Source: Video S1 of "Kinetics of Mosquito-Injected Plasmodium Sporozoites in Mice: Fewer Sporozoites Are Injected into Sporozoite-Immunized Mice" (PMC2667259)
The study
The authors let Plasmodium-infected Anopheles stephensi mosquitoes bite anaesthetised mice, with or without immunity against sporozoites, and examine what happens to sporozoites at the bite site.

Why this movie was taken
It looks at the skin during probing when mouse antibody and parasite match. The ear pinna of a living mouse is filmed by intravital widefield fluorescence (10x objective, dual green/red filter). The mouse received, a day earlier, intravenous FITC-labelled monoclonal antibody 3D11 against the P. berghei CS (sporozoite surface) protein; green is this antibody, also present as tissue background. The mosquitoes carry wild-type, non-fluorescent P. berghei; their saliva contains sporozoites and soluble CS protein. A proboscis appears orange by autofluorescence; one had probed in this field just before filming began. Single panel; white arrows added by the authors. Exposure 1 s per frame, about 3 min real time, no printed clock. Scale bar 100 µm.

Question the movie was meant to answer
Does the distribution of antibody fluorescence in the skin change where mosquitoes probe, and if so where and when?

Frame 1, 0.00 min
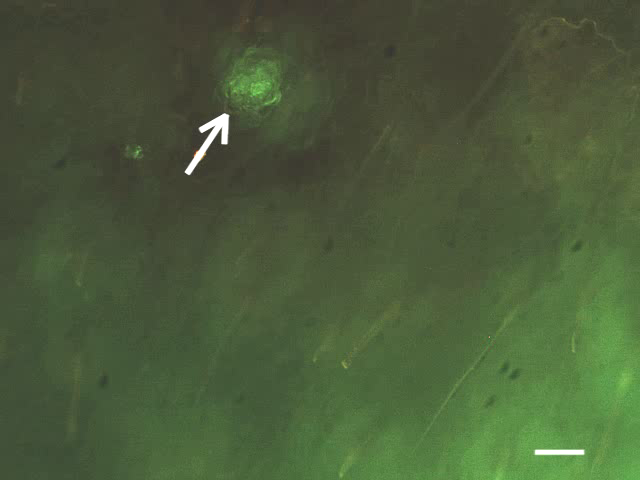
The living mouse ear is holding a local concentration of anti-CS antibody where a mosquito has just probed. Passively transferred 3D11 circulates in the blood and seeps into the dermis, giving the uneven glow across the tissue, among autofluorescent hairs. While searching for blood, an Anopheles mosquito pushes its mouthparts through the dermis and releases saliva, here carrying sporozoites and shed CS protein. 3D11 binds the repeats of CS; in solution about eleven of its binding arms fit on one CS molecule, and the whole antibody precipitates CS, presumably by cross-linking it (PMC7704109). The parasites carry no reporter, so only antibody that has gathered on or around antigen would reveal them.

The experiment asks whether probing redistributes this antibody. At the arrow, it already forms a deposit roughly 120 µm across, with a granular, folded core and a fainter halo; a patch of about 35 µm lies apart from it. Antibody and salivary CS protein have probably precipitated together, but the folds alone do not show this, because surface skin cells lit by antibody beneath them could also look folded. Antibody-rich plasma leaking from a pierced vessel could brighten the site too. Because filming began after this probe, the frame cannot show how fast the deposit formed. Elsewhere no comparable deposit is present, so that skin provides a baseline for new probing.

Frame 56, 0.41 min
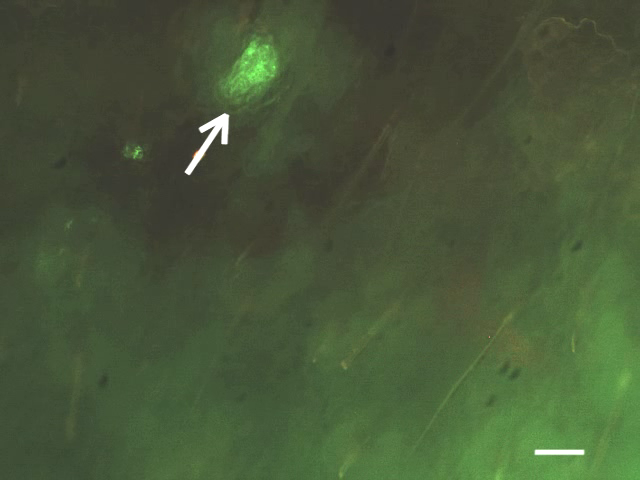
The antibody signal at the recently probed site is still rising. By about 0.34 min the rounded, folded core has lengthened into a larger, brighter oblong, gaining about a third in peak signal above the surrounding skin; it then nearly levels off. A diffuse antibody glow around it brightens too, while skin farther out darkens.

More 3D11 may be binding and cross-linking salivary CS protein. However, the small isolated patch about 300 µm away gains a similar third in peak brightness over the same period, although it is a separate structure. Hairs elsewhere keep nearly the same sharpness, so the whole field has not been refocused. This part of the skin has probably moved closer to focus, as dermis might when it recovers from the pressure of the mouthparts. The rise therefore cannot be read simply as antibody accumulating, and the darker skin beside it fits tissue movement at least as well as local antibody depletion.

Away from the deposit, a faint autofluorescent haze, possibly an out-of-focus proboscis, has hovered over the skin since about 0.05 min, weakening only near 0.25-0.30 min. By 0.41 min it reaches into fresh skin. No antibody has gathered there, so new deposition has not yet begun.

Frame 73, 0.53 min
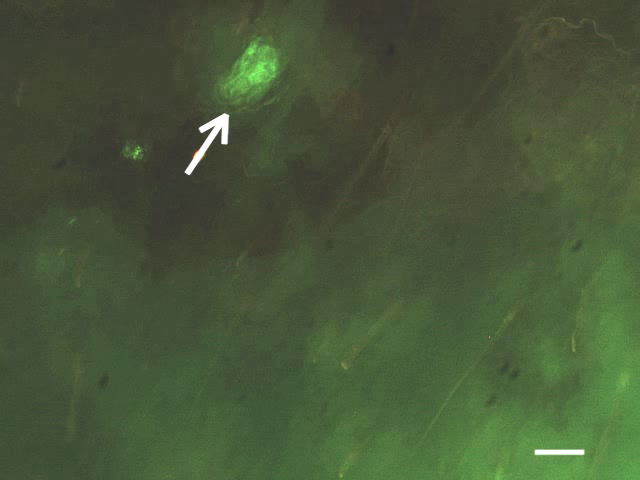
A mosquito has touched or probed the skin well away from the old deposit, and the antibody signal there has changed within a few seconds. The earlier haze sharpens into a tapered autofluorescent rod at 0.45 min, supporting its identification as a proboscis. It is caught in a single exposure, and by the next, about 2.6 s later at 0.49 min, it has left that spot. Close to where its tip lay, a soft patch of anti-CS antibody signal roughly 60 µm across now stands out, bordered by a darker zone. The frames from 0.49 to 0.53 min repeat one exposure, so they do not yet show that the patch lasts.

Saliva carrying CS protein may be drawing 3D11 into complexes. It may also simply push antibody-bearing fluid aside, leaving a dark zone. The patch is faint and lacks the granular, folded look of the arrowed deposit, so dermis indented or displaced by the mouthparts could produce the same bright centre and dark rim. Whether the patch brightens and lasts should help to separate these. The arrowed deposit changes little, although faint autofluorescence now appears beside it, perhaps the repositioned proboscis.

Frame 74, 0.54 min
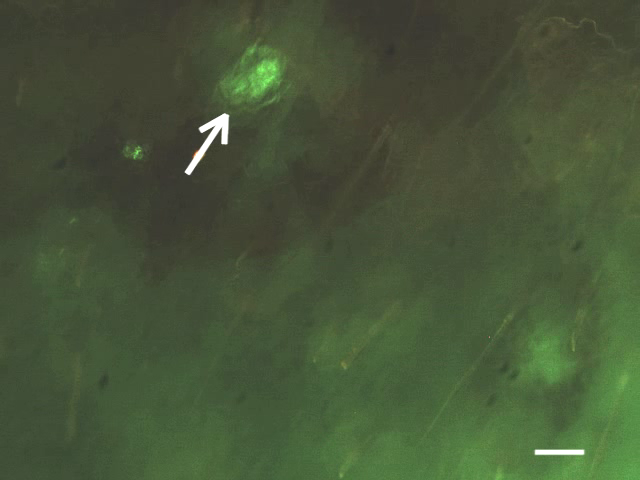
The new probing site gains anti-CS signal abruptly. From one exposure to the next, about 2.6 s, the soft patch brightens and roughly doubles in width, from about 55 to 115 µm, while the dark zone spreads around its other side, beside a hair. The nearest hairs move sideways by less than 1 µm, so the skin has not simply slid; but one of them loses about a tenth of its contrast, so the skin has probably changed depth a little.

Diffusion alone looks too slow: even as fast as in water, an antibody would typically move only some 20 µm in this time, so 3D11 is unlikely to have been drawn from the whole rim to form this patch. A faster process probably contributes, such as ejected saliva pushing interstitial fluid, plasma leaking from a pierced vessel, or dermis lifted toward focus by the mouthparts. Complexes with salivary CS could form within that disturbed fluid, but the patch is brighter without yet being granular, so precipitation remains unproven.

The older deposit also loosens and dims slightly at its edge, with no proboscis clearly visible there, suggesting tissue movement or a focus shift rather than loss of antibody.

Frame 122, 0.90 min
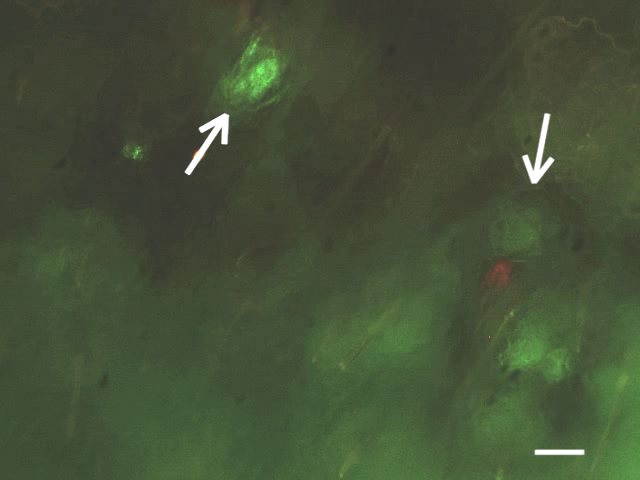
The mosquito is probing again, and antibody signal appears at a second fresh site while the first one changes shape. The first patch brightens until about 0.65 min, then loses roughly a quarter of its extra signal and splits into two sharper-edged, granular lobes by 0.90 min. Precipitating 3D11 and salivary CS could give such texture, but a forming precipitate should not dim, so unbound antibody is probably dispersing or the dermis is settling as well. Most of the darkening beside the patch is complete within about 7 s, by 0.65 min. That is fast for antibody to be drawn inward, and fits saliva or pressed tissue displacing antibody-bearing fluid better.

About 250 µm away, the autofluorescent proboscis appears faintly by 0.65 min and clearly by 0.68 min, and its visible shaft lengthens to roughly 400 µm by 0.83 min. From 0.85 min only a short, bright segment remains, probably the tip region held at the skin. Beside it, a smooth antibody patch about 90 µm across, ringed by darker dermis, emerges at 0.90 min between one exposure and the next, within about 2.6 s. Ejected saliva pushing interstitial fluid, or tissue displaced by the mouthparts, explains this more easily than precipitation alone. Dermis about 300 µm from both sites has also begun to brighten, without visible contact there. The old deposit persists with little change.

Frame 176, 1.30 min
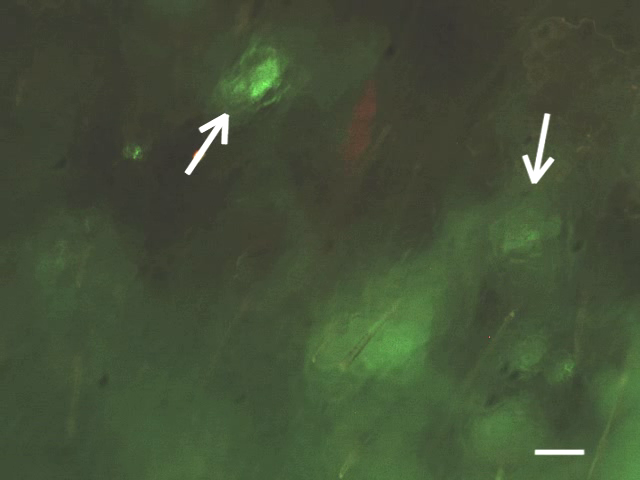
The mosquito returns to the arrowed second site, where the antibody pattern is reorganising while the first new patch keeps fading. The proboscis has left view by 1.00 min, yet the second patch keeps most of its brightness and gains texture. From 1.17 min faint autofluorescence from the mouthparts crosses it; the patch then becomes streaked and wider, and its signal dips slightly. Early precipitation of 3D11 with salivary CS is plausible, but the abrupt reshaping as the mouthparts return points to pushed dermis too.

The first patch continues the dimming that began near 0.70 min, leaving a weak disc and, separately, one small granular spot. A cross-linked lattice should not dissolve in 20 s, so the disc fits unbound antibody or loose complexes dispersing, or dermis settling out of focus. The spot holds its signal far better, as a small precipitate would.

The largest gain now lies elsewhere: the broad dermis beside these sites brightens by about a quarter at its centre without becoming granular. Leaked plasma, displaced fluid, or saliva released by stylets hidden below the visible proboscis could cause this. The oldest deposit dims gradually, as does the small isolated patch near it, suggesting a shared change in tissue depth. By 1.30 min the proboscis lies between the old deposit and the second site, with no deposit there yet.

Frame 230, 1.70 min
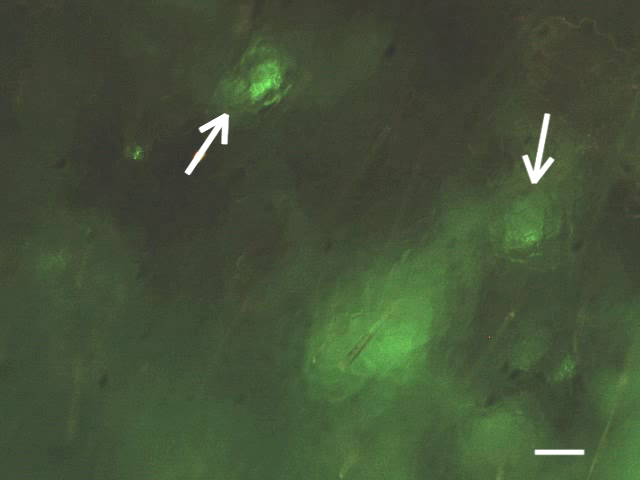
The second probing site is building a more distinct antibody deposit after the mouthparts have left it, which favours precipitation of 3D11 with salivary CS over pushed dermis alone. Between 1.30 and about 1.43 min the streaked patch there tightens, and a granular focus roughly 40 µm across brightens along one edge. It then persists to 1.70 min while fine curved outlines sharpen around it. Relaxing dermis could sharpen those folds too, but the neighbouring hairs hold steady and the first patch keeps fading, so a general focus shift is unlikely.

The proboscis shrinks to a tip by 1.43 min and is gone by 1.50 min. No deposit follows where it lay, so its presence alone is not enough; it may have released no saliva there, or stayed above the skin.

The antibody-rich dermis near the second site brightens gradually but stays largely smooth, which would fit plasma leakage or tissue swelling better than precipitation. The oldest deposit persists, its core slightly more compact.

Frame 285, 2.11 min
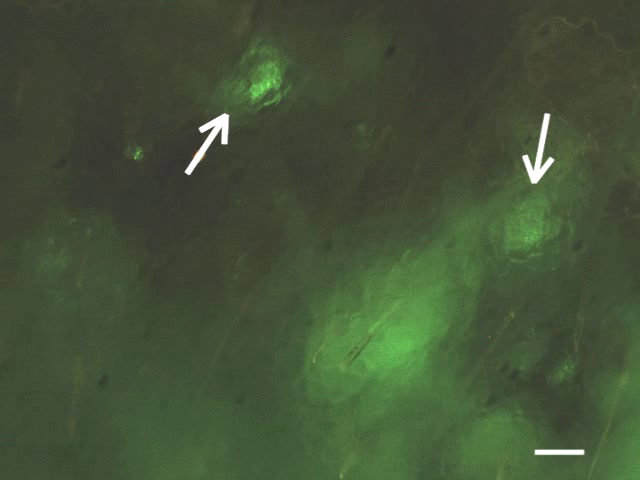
The second site's antibody deposit is spreading its texture rather than gaining much brightness, as expected if 3D11-CS complexes remain trapped in the dermis. The granular focus along its edge softens by about 1.83 min, when a faint autofluorescent tinge beside it may be the mouthparts passing out of focus. Antibody signal then fills the patch more evenly, about 90-100 µm across and with fine curved outlines, by 2.11 min. Redistribution of complexes could do this, but so could dermis settling after being pressed, so this slightly weakens my reading of the bright focus as growing precipitate.

A faint speck about 25 µm wide emerges from about 1.90 min between the two marked sites, in the general area where the proboscis last lay. If it is antibody, a little salivary antigen may have been left there after all, though a small focus change could also reveal it.

The first new patch has almost vanished, except for its granular spot. The oldest deposit holds its folded core, consistent with a stable precipitate.

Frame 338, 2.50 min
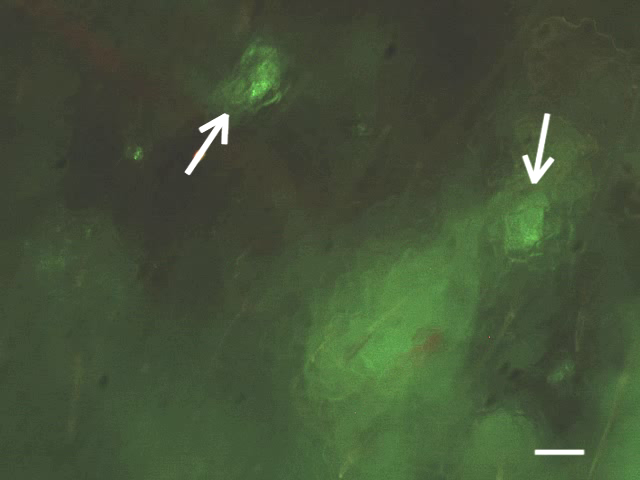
The second site's antibody core strengthens slightly, while the antibody-rich dermis beside it loses its bright centre. From about 2.20 min that broad glow dims and evens out, and fine scalloped outlines, probably of skin-surface cells, show through it. Over these 18 s, unbound 3D11 could diffuse only several tens of micrometres, so dispersal might soften the centre, but sharper surface outlines suggest a change in tissue pressure or depth too. Its failure to become granular still fits antibody in displaced fluid or leaked plasma better than a precipitate.

The mouthparts come back here: at 2.36 min a tapered autofluorescent streak, roughly 170 µm long, lies within this dermis. It almost vanishes at 2.43 min and returns by 2.47 min as a blurred patch about 65 µm across, still present at 2.50 min, as if the mosquito were lifting and replacing its mouthparts. A broad, blurred band appears beyond the oldest deposit, also at 2.36 min, perhaps another mosquito appendage. Neither has yet left antibody behind.

The second site's core gains about a tenth in signal, as trapped 3D11-CS complexes might; its straight edges partly follow the image-compression grid and say little about its shape. The oldest deposit shrinks and dims briefly near 2.31-2.36 min, probably because the approaching mouthparts press the skin, then partly recovers.

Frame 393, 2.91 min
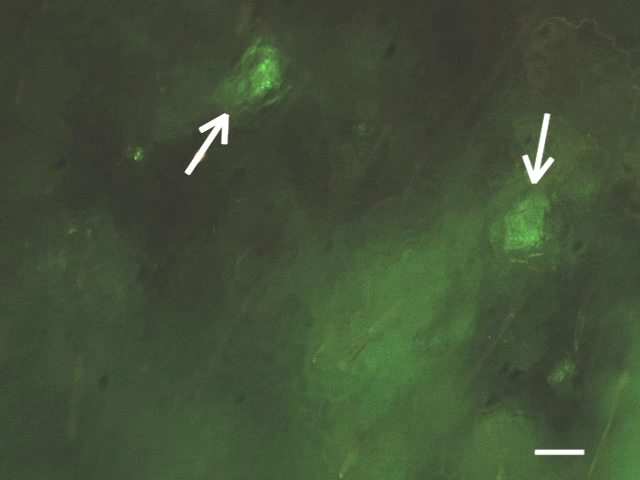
The second site's antibody core goes on brightening after the mouthparts have left, which supports trapped 3D11-CS complexes over continued pressing. Its signal above the surrounding dermis rises by a further sixth or so while the skin around it stays level or dims slightly.

The latest contact with the mouthparts, by contrast, may be leaving only a faint antibody trace. The autofluorescent patch is gone by 2.52 min, and a dark cleft then shows in the antibody-rich dermis beside where it lay. By 2.70-2.78 min a weak, speckled band of 3D11 signal lines the cleft and persists to 2.91 min. This could be early complex formation with newly released CS, but dermis creased by pressing would also give a cleft with bright edges, and the band is much weaker than either arrowed deposit. The surrounding glow keeps dimming without turning granular, as expected if unbound antibody is dispersing or the tissue is settling.

The first new patch's granular spot persists and even strengthens slightly, so a small precipitate probably did form there. The oldest deposit lengthens and brightens as the blurred mosquito band leaves, peaks near 2.70 min, then dims again. This looks like skin springing back after pressure rather than new antibody binding.

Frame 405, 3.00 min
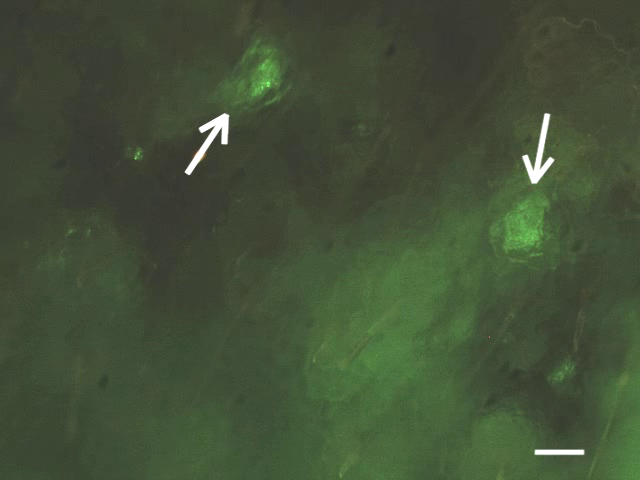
The system barely changes over these last 5 s: the antibody already gathered at probed sites stays there, with no mouthparts clearly in contact. The second site's core still stands out and is marginally brighter, as expected if 3D11 is held by salivary CS in cross-linked complexes. The first new patch's granular spot also persists. The oldest deposit keeps its folded core but dims slightly, continuing its return from the brief brightening after the mosquito lifted away.

The faint trace beside the antibody-rich dermis has not strengthened or become granular, so creased tissue remains at least as likely there as new complexes. The weak speck between the arrowed sites stays faint after about a minute, so any antigen left there was probably little.

Overall, antibody distribution did change locally, within seconds to tens of seconds of probing, but not at every contact, and not all of it lasted. Folded texture alone is weak evidence of precipitation, because skin-surface cells over an antibody-rich spot can look folded too; persistence and continued gain are stronger. Because the parasites carry no reporter, the movie cannot show whether sporozoites are held within these deposits, or separate soluble CS from CS on their surface.

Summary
Circulating anti-CS antibody 3D11 seeps into the dermis, where it can meet CS protein released with mosquito saliva. Whole 3D11 precipitates CS in solution, presumably by cross-linking it (PMC7704109), so complexes probably form where saliva lands. At 0.00 min, the recently probed site already holds a folded antibody deposit. It enlarges and brightens until about 0.47 min, then loses roughly a third of its extra signal by 2.2 min. A separate small patch rises and falls with it, so tissue depth probably explains much of this.

The mouthparts contact fresh skin at about 0.45 min. A soft antibody patch follows, brightens abruptly at 0.54 min, peaks near 0.65 min and then fades, leaving a small granular spot. A second patch appears about 250 µm away at 0.90 min, within one 2.6 s interval between exposures, and is reshaped when the mouthparts return at 1.17-1.28 min. From then to 3.00 min its extra signal nearly triples, mostly without mouthparts in contact. A broad area of dermis beside these sites brightens smoothly from about 0.8 min, peaks near 2.1 min, and loses two-thirds of its gain by the end. The fastest changes probably include fluid or tissue displacement; the lasting deposits better fit trapped complexes.

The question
Yes: antibody fluorescence redistributes locally where mosquitoes probe. The second arrowed site is the clearest case: no deposit at 0.54 or 0.85 min, a smooth patch at 0.90 min, a streaked one at 1.30 min, and a steadily brighter core to 3.00 min. The first new site changes within seconds (0.54 min) but retains only a small spot. The oldest deposit was present before filming, so its onset is unknown.

Two companion movies support dependence on matching antigen: with P. yoelii-infected or uninfected mosquitoes, the proboscis appears but no comparable bright deposit forms. These are single fields with different contacts, so they do not exclude chance differences in where saliva or plasma went. This movie alone cannot show sporozoites. A letter by an author of the study reports, from confocal microscopy and protein A staining, that many sporozoites are trapped within apparent immune complexes in the skin (PMC6737240).

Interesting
First, darker dermis borders the new patches and still surrounds the small spot at 3.00 min. It forms mostly within about 7 s. Skin also darkens in the uninfected-mosquito movie, without CS, and on a slide saliva leaving the proboscis forms a dark globule in fluorescent medium. Saliva or pressed tissue displacing antibody-bearing fluid is therefore likelier than depletion by complexes. My confidence is moderate. A differently labelled non-binding antibody should darken equally under displacement, but not under depletion.

Second, contacts leave unequal traces: a growing deposit, a small spot, or only a faint speck near where the proboscis lay at 1.30-1.43 min. Salivary antigen release may vary between probes, or some contacts may not enter the dermis; in other mosquito work, the proboscis is sometimes moved over the skin before the stylets enter, and repeated probing is common (PMC3521732). The difference is clear; its cause is uncertain. Labelled saliva and depth-resolved imaging would link delivery to deposition.

Third, the broad smooth glow is one of the largest gains in the movie, yet it appears without visible contact there and then reverses. Plasma leaking from a damaged vessel, swelling, or saliva from stylets hidden beneath the skin could cause it. Neither companion movie shows such a glow, but that is too few fields to choose. My confidence is low. Intravenous fluorescent dextran plus a vessel label would reveal leakage, and a blunt-needle press would test pressure alone.

